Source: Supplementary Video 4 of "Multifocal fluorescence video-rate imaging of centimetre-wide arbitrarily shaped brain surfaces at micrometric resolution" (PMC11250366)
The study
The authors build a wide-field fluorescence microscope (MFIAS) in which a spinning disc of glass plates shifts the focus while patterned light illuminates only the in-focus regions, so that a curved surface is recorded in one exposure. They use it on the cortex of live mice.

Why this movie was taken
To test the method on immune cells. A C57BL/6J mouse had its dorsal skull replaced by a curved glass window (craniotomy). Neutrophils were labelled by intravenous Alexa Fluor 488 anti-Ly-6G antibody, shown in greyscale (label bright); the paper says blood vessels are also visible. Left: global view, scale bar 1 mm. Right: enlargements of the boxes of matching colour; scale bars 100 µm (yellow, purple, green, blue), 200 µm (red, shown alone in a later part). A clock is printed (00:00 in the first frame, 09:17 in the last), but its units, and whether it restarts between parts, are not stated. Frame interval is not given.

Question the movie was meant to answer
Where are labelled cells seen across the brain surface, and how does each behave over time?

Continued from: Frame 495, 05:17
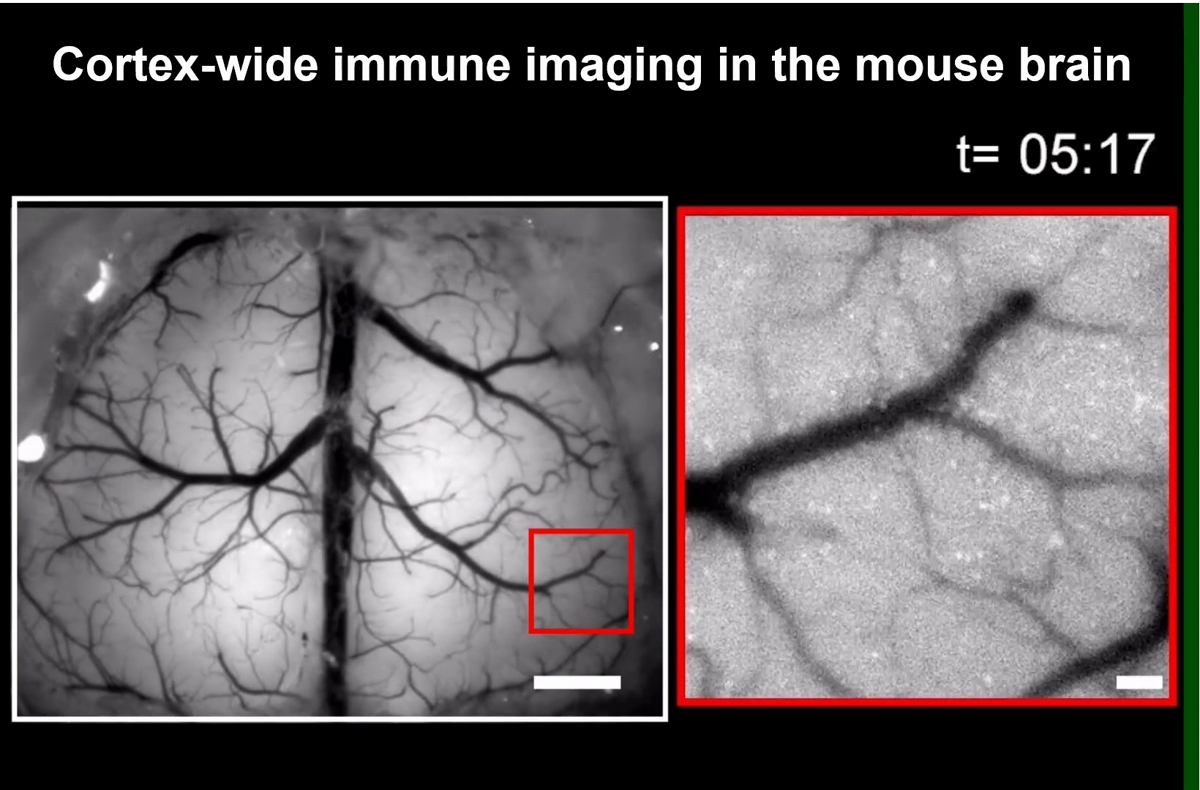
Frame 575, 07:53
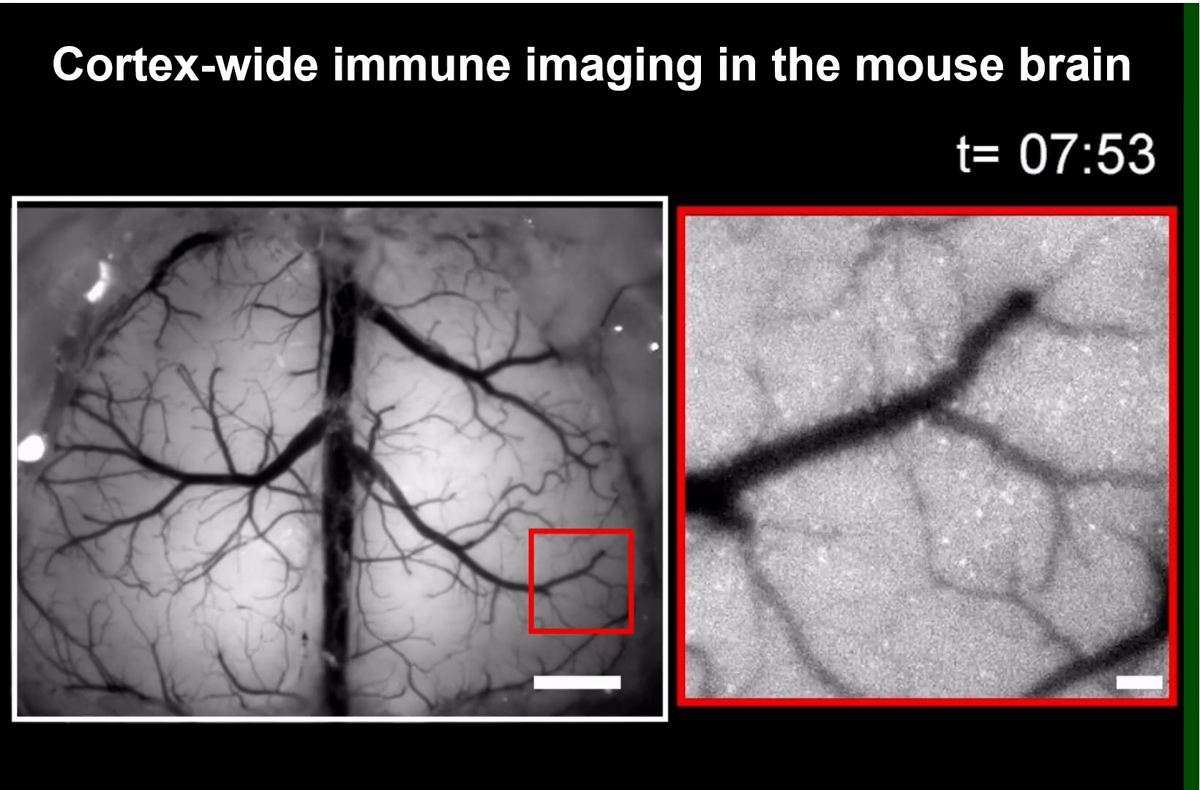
The labelled body lodged in the fine branch is released. It brightens to a peak at 05:41, is about 40 by 30 µm, fades at 05:53 and has gone by 05:59, after which the branch's lumen is dark and continuous again. It had been held for less than a minute. Like a brief plug, it interrupted the dark blood column and cleared without lasting residue; whether flow stopped is not visible. In other work neutrophils stall brain capillaries in mouse models of Alzheimer's disease (PMC11710454). A small labelled point beside the branch moves slowly away from it through 07:53, but it was present before the body cleared, so it need not be a fragment.

In the tissue between the fine branches, neutrophils turn over by crawling more than by lodging and release. One can be followed for about 50–60 µm on a curved path. Patches that look compact at 05:41 are neighbouring cells that later move apart. The count of labelled points stays level.

The main vein and side branch keep dark lumens throughout. In the angle between them, labelled points remain, so the earlier dimming there was not a lasting loss.

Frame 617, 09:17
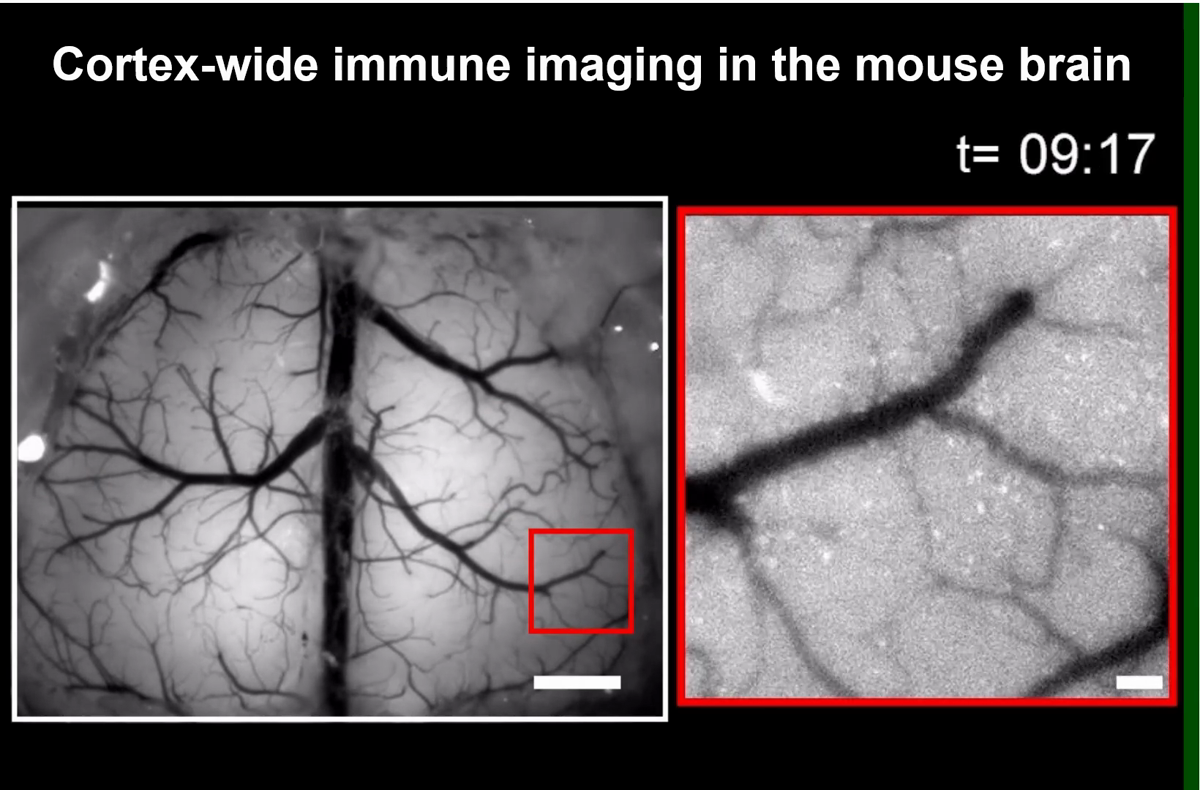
A large labelled body appears in the tissue above the main vein, along the line of a fine vessel. It is absent at 08:59, faint at 09:05, and bright and elongated at 09:11 and 09:17, staying at one site. At about 80–100 µm long and 35 µm wide, blur included, it is too big for one neutrophil. So abrupt an onset fits arrival and lodging of a preformed clump better than gradual local recruitment, and its shape suggests that it lies in the small vessel. Drifting labelled debris is possible, especially as a dark smudge appears beside it at 09:11 and stays. How long it is held cannot be told, because the movie ends.

At 08:35 the looping surface vessel at the edge of this territory brightens for one sample, at the same time as the tortuous vessel seen in the first part loses part of its dark column. Blood rich in label or poor in red cells probably passed through neighbouring surface vessels together.

Single neutrophils keep crawling between the branches at about the same speed and number as before. The main vein and side branch keep dark lumens, without a mass on their walls.

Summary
Ly-6G-labelled neutrophils crawl over the living cortex, between veins that drain to the superior sagittal sinus. Most cells that can be followed shift about 9–12 µm in a clock minute, on winding paths and in no common direction, while their number stays level. Larger bodies are caught briefly. On a lateral vein a mass appears at 01:24, reaches about 70 µm by 02:30, breaks up and is gone by 03:42; smaller material is held at nearly the same site from 05:24 to 06:18. The second part shows the same session in another territory: a fine branch is interrupted by a labelled body from about 05:00 to 05:53, and a larger body lodges nearby at 09:05–09:17. A cluster at a venous branch point stays throughout and slowly spreads. Surface vessels also brighten for a sample or two, most clearly at 03:17, 05:05 and 08:36. Flow, rolling and vessel exit were not resolved.

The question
The movie answers much of this. Labelled cells occur between vessels in every territory shown, beside vein margins, at a branch point and over the sinus. Several behaviours can be told apart: crawling by most tissue cells, long retention at the branch point, and capture with release on the lateral vein (01:24–03:42) and in the fine branch (05:05–05:53). Over the sinus some cells can be followed for minutes, so they are slow or held. Units are not stated, but the second field turns over at 60, and crawling of 11–16 µm per minute for three cells beside the lateral vein fits minutes and seconds (10 µm per minute in muscle venules, PMC4007766). Fast cells in the blood are not seen, and without a wall label, cells inside small vessels cannot be separated from cells in meninges.

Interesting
Two cells beside the lateral vein use one line: the second reaches, at 10:54, the place where the first began at 00:00. A hidden small vessel or a tissue fibre could guide both. I am confident of the tracks, not of the guide. A vessel-wall label with depth-resolved imaging would decide.

Clumps were caught twice within about 10 µm on one vein, and once in a fine branch of the other hemisphere. They could be neutrophil–platelet aggregates on activated endothelium. I am confident of the reversible signal, but not of its composition. Platelet and endothelial labels, with P-selectin or integrin blockade and a thinned-skull control, would test it.

A tortuous vessel lost part of its dark column at 08:30–08:36 while a neighbouring loop brightened. Label-rich or red-cell-poor blood may have passed through both (moderate confidence). A second plasma or red-cell label at video rate would show whether flow slowed first.

